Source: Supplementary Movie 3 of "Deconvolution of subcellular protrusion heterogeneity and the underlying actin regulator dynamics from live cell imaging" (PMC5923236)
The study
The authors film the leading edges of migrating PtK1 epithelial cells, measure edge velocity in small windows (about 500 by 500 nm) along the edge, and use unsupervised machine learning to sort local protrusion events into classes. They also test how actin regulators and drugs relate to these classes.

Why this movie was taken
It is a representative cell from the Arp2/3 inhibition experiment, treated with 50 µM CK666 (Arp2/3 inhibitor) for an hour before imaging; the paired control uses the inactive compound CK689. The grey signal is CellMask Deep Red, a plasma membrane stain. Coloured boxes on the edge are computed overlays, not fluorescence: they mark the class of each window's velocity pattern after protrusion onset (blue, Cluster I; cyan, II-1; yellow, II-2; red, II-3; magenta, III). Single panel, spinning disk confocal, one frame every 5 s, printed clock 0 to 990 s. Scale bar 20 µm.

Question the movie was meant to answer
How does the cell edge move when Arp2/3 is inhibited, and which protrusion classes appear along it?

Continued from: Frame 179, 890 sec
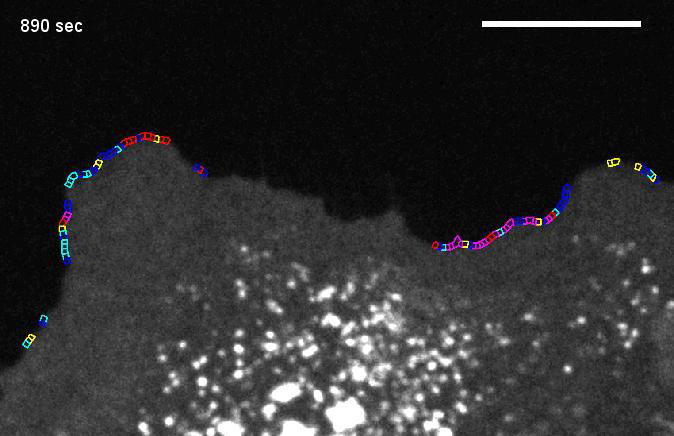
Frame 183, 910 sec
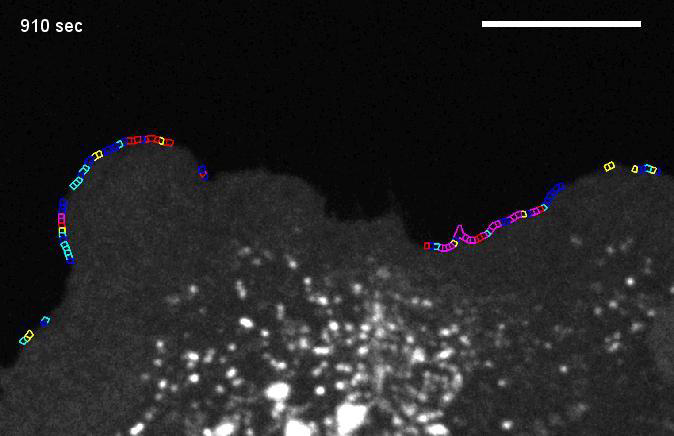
The cell pushes out where its margin was dented and gives way where it was peaked, so surviving actin assembly keeps rounding the edge. Over the filled cleft, the sheet domes up by about 1.5 µm but stops spreading sideways: its step stays put, and the hollow beyond barely changes. The right spike's sheet pulls back slightly from a faint fibre, as if contraction continues around an adhesion.

On the lower-left front, the dip beside the old shoulder refills by about 1 µm under Clusters I, II-1 and II-2, while the II-3-lined crest settles slightly. That margin is switching direction again within about 20 s.

The bay's right half gains 1–1.5 µm under III, I and II-3, and its Cluster I wall moves in as the corner above sinks. Its left wall withdraws about 1 µm. One III outline flickers along a fine fibre, so it does not mark protrusion. Formins, VASP or residual Arp2/3 could supply these pushes.

Deeper endosomes align into a streak toward the right spike by 910 s, probably along microtubules.

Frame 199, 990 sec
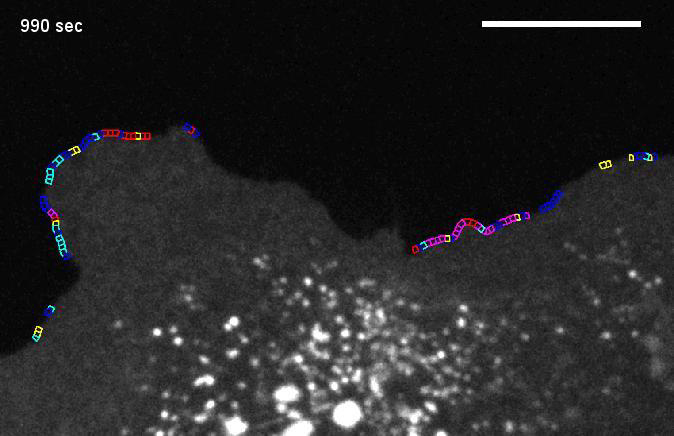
The lower-left front grows in two directions while the sheet beside it collapses. Its outer flank spreads about 3.5 µm, some two-thirds of it by 950 s, under Clusters I, II-1 and II-2 with a little III. The dent facing the central lobe fills by 3-3.5 µm into a new peak, quickly until 930 s and then more slowly, with only I and II-3 windows beside it. The dome I described over the filled cleft holds until about 940 s, then collapses into a slope as the hollow and right spike sink about 2 µm, leaving a faint fibre.

On the bay floor, a rounded bump of about 2 µm stands by 990 s under III and II-3 where a fibre outline had flickered; sheet may be filling around that fibre, though edge tracking could exaggerate it. The right half stalls, while the far-right margin beyond it rises 1-2 µm.

Endosomes in the streak disperse, with no visible delivery.

At the movie's end, CK666 has not stopped protrusion: every class appears, and Cluster III persists. Formins, VASP or incompletely inhibited Arp2/3 could sustain this; pressure is another possibility, since Arp2/3 inhibition increased bleb-like protrusions and weakened membrane-cortex attachment in MCF10A cells (PMC4072770). CellMask reports none of these.

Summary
The cell edge moves according to the local balance between actin assembly, which pushes the membrane out, and contraction, retrograde flow, membrane tension and adhesion, which oppose or hold it. With Arp2/3 inhibited, this PtK1 cell kept remodelling. Its visible area fell by about 23% until about 490 s, then recovered two-thirds of that loss by 990 s. In the first phase the left lobe collapsed, leaving probable retraction fibres (340 s), and the central lobe sank between spikes that were probably pinned by adhesions, while the lower-left notch filled. From about 350 s protrusion spread along the lower-left margin and later along the far right. A shoulder burst out at 585-595 s, and its front then grew and shifted toward the central lobe, back and forward again (725-890 s). The bay floor stalled from about 550 s, then advanced clearly after 735 s. By 990 s a new left lobe stood beside the collapsed central one. Formin- and VASP-driven elongation could supply the push, as could uninhibited Arp2/3, since CK-666 spares complexes containing ArpC1B (PMC11316031), or pressure. CellMask cannot distinguish them. Endosomes rearranged throughout, probably along microtubules.

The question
The movie answers this partly. Under CK666 the edge still protrudes, in scattered episodes that pause, reverse or shift sideways while neighbouring stretches withdraw. All five classes appear: labels are sparse at 340 s, whereas by 620-790 s I, II-1 and II-2 line much of the lower-left and far-right fronts, with II-3 on parts of the lower-left crest. Cluster III concentrates on the bay floor, which advances clearly by 790 s after a long near-standstill. Accelerating protrusion is therefore not abolished here. Labels do not map simply onto net advance, and some trace fibres. No window joins the analysis after about 755 s, so the late bridge and dome over the cleft have no class. The CK689 movie looks broadly similar: lobes collapse and refill, all five classes appear, and typical edge speed is about 1 µm per minute in both cells. Cluster III takes roughly a third of the labelled outline there and under a quarter here, and Cluster I about a quarter there and 40% here. With one cell each, this cannot show that inhibition made any class rarer or slower.

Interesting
The new left lobe (990 s) occupies much of the collapsed lobe's former footprint (0 s). Fibres, adhesion remnants or deposited matrix may guide re-spreading. The overlap is clear; guidance is a guess. Imaging paxillin and fibronectin, then cutting fibres or patterning the substrate, would test it.

Lobes collapse as recesses fill, and the edge partly inverts its relief between 340 and 990 s. Membrane tension or a shared actin pool could couple distant stretches, but coincidence is possible, so my confidence is low to moderate. Cross-correlating velocities across many cells, measuring tension with a tether, and locally triggering Rac or contraction would help.

Endosomes reached far into the original left lobe but are nearly absent from its replacement. New sheet may expand before microtubules enter, without nearby endosome delivery. The depletion is fairly clear, though small vesicles may be missed; the cause is uncertain. Imaging tubulin and Rab11 together during regrowth, with and without low-dose nocodazole, would test this.

